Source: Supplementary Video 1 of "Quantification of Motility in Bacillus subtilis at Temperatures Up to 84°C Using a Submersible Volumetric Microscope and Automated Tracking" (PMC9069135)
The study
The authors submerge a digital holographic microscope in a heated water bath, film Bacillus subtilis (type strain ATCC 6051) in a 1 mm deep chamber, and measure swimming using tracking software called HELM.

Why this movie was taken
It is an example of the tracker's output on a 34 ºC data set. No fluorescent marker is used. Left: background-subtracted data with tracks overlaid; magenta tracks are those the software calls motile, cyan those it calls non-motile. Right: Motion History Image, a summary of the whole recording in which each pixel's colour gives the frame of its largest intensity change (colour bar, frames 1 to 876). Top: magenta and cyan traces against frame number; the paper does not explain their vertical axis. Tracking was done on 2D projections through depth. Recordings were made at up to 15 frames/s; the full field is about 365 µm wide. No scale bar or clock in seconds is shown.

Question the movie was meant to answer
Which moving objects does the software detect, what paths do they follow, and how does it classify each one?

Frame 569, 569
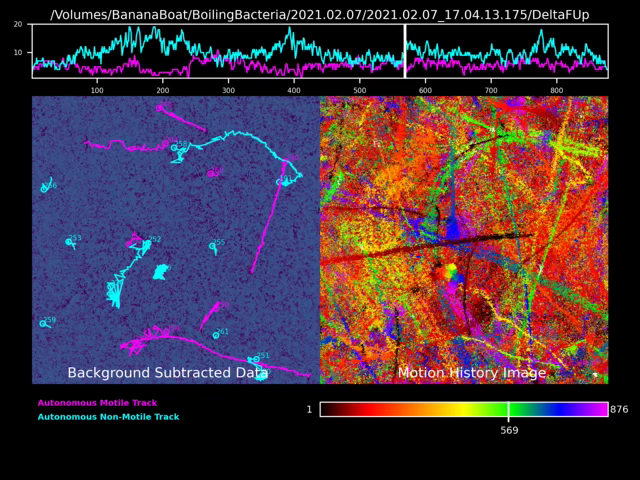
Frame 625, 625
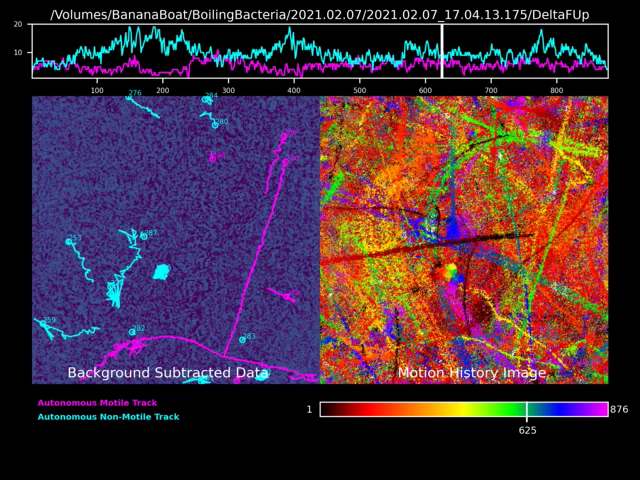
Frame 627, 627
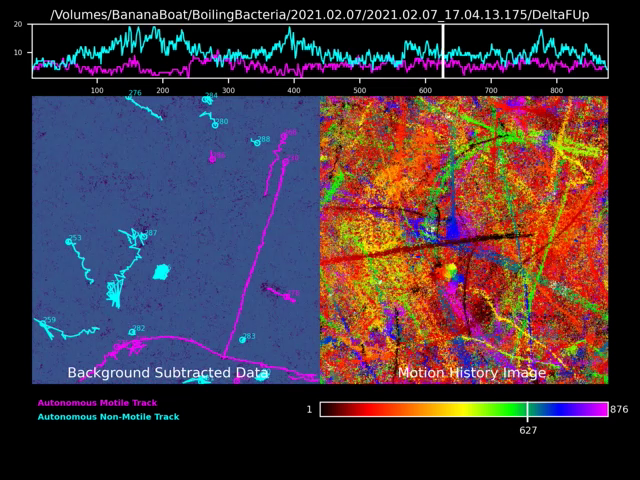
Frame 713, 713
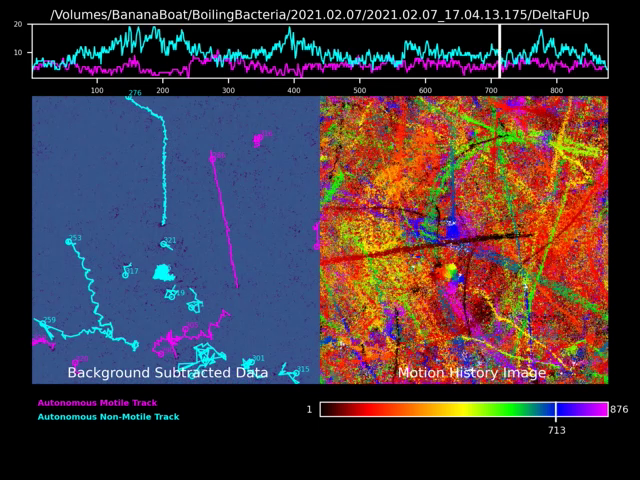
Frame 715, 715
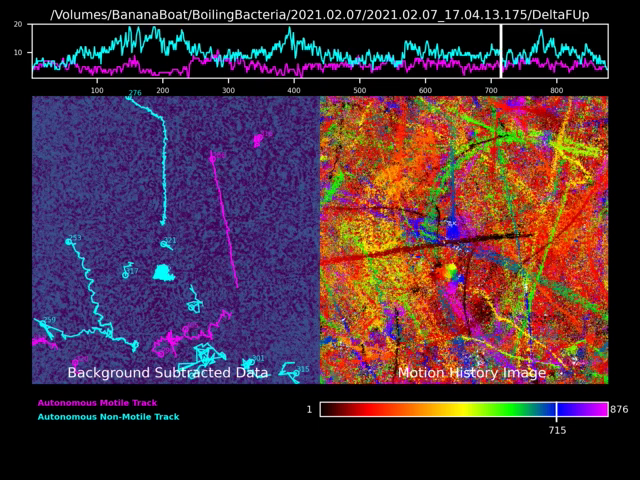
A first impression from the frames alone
A slow swimmer follows a strikingly regular wavy path. Seen: track 253 covers about 100 µm between 569 and 675, at roughly 15 µm/s, with evenly spaced undulations about 10 µm apart and a few µm wide. It is labelled non-motile. Known: a swimming body can precess against its bundle and trace a helix, and noise alone rarely keeps a constant pitch. Inference: an unusually wide helix could come from an off-axis or few-filament bundle, which would also lower forward speed and lead the classifier astray. The apparent period, near 0.7 s, could be an alias of much faster body rotation.

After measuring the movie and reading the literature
A bacterium swims along a regular corkscrew-like path
One Bacillus cell that the software calls non-motile moves about 115 micrometres along an evenly waved path, which is probably the flattened view of a slow wide corkscrew; the authors already show and name another such path, from this same recording, as "helical swimming".

Whether this path is a helix cannot be tested here: the movie is a projection through depth, and neither the cell's body nor its flagella are visible at the tip of the track. What can be tested is the wave.

Track 253 crosses 112-117 µm at 13.3 µm/s between frames 551 and 677. Its sideways displacement has one narrow peak at 15.7 µm, matched by 0 of 20,000 red-noise paths; after the first 28 µm its crests are 15.1 µm apart with 6% variation, about one second per turn. The reader's pitch of 10 µm and period of 0.7 s were too small. Of 10 long live tracks measured alike, only this one survives correction for multiple tests; the authors' own helical example, track 126, is nominal (p=0.017), and the other eight show nothing. Those tracks were chosen by eye, so the count is no rate.

Some checks went against the reading. A cruder first trace found no significant peak. The Motion History Image looks scalloped along the same line, but the match is not significant: 7% of shifted versions do as well. One overlapping track, m700, carries 1.2 µm of motion at the crest frequency, although four others carry at most 0.35 µm, so vibration is unlikely. Aliasing would need sideways motion of 167-191 µm/s.

Active swimming is likely: killed cells at 34 ºC leave no long trails (Figure S6B), and track 259 travels in another direction at the same time. Speed alone is weaker evidence, because the tracker assigns killed cells about 10-12 µm/s (Figure 7A).

I put a wide helical path at about 65%. A long cell or fringe pattern whose image centre swings is the main rival at about 23%. An off-axis or few-filament bundle is an untested cause; simulations of long B. subtilis-like cells agree only in direction, with badly bundled flagella giving wider, slower wobble. That the wave misled the classifier is untested.

The paper already has the phenomenon. It names helical tracks, counts eight at 34 ºC, and displays track 126 from this movie in Figure 6G. It says that labels need manual correction, and shows a 'non-motile' cyan track as circling (Figure 6I). Wide bacterial helices were resolved in three dimensions in Pseudomonas aeruginosa earlier. What is left is a pitch, width and period for one more example. Reconstructing the original holograms in depth would decide between helix and swinging image.

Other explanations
(1) Swinging image centroid: a long cell or chain turning slowly as it swims, or detection alternating between diffraction fringes. About 23%. The MHI uses the same projected data and its match is not significant, so this is not excluded.
(2) Planar active wiggle, no depth component. About 5%; not testable here.
(3) Alias of fast body rotation. Under 3%: 14-16 Hz with this width needs 167-191 µm/s sideways. This argument assumes that the cell's centre really moves by that width.
(4) Vibration. Under 2%: at 0.97 Hz, four of five overlapping tracks have 0.05-0.35 µm (259, 276, h281, m719). The fifth, m700, has 1.21 µm, against this reading, but it has no significant wave under 20 µm (p=0.20), and at 33.8 µm/s that frequency is a 35 µm bend in a 127 µm track. By the same fixed-frequency measure 253 has only 0.66 µm, because its fitted peak is nearer 0.84 Hz.
(5) Random jitter: 0 of 20,000 null paths; under 1%.
(6) Passive drift of a dead cell: about 2%; no long trails in Figure S6B, no significant wave in 2 drift tracks at 84 ºC.

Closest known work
Nearest: PMC9069135, the source (opened): helical swimming named and shown from this same recording; differs in being track 126 and in having no pitch or period. Left as new: only pitch, width and period for one further track.
PMC3909247 (passages opened): holographic 3D tracking of P. aeruginosa; helix about 2% and pseudohelix about 6% of the time, cause not understood; other species, depth resolved.
PMC7940165 (passages opened): simulated elongated B. subtilis-like cells; badly bundled ones wobble at about 42 against 21 degrees and at lower frequency; no measured paths.
PMC4659942 (passages opened): 3D tracking including B. subtilis, run-tumble; no helical path in the passages read.
PMC7522084 (abstract only): E. coli, flagellar helix rather than path.

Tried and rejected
First row-by-row centreline: not significant (p=0.55) because it smeared near-horizontal segments and included the final knot; its tip tracker failed. Replaced by a shortest-path trace on frames before the knot. MHI overlay at 292 px was misregistered, corrected to 288 px; its circular-shift test then came out non-significant (7%). Fixed-frequency vibration test was mixed because of m700. Killed-cell speeds failed to fit; the speed fit of track 146 (about 3-4 µm/s) is unreliable, and its path trace partly leaves the drawn line. Cell image at the tip not resolved. The searches in checks gave nothing directly relevant. Tracks were chosen by eye, so 1 of 10 is not a population rate.

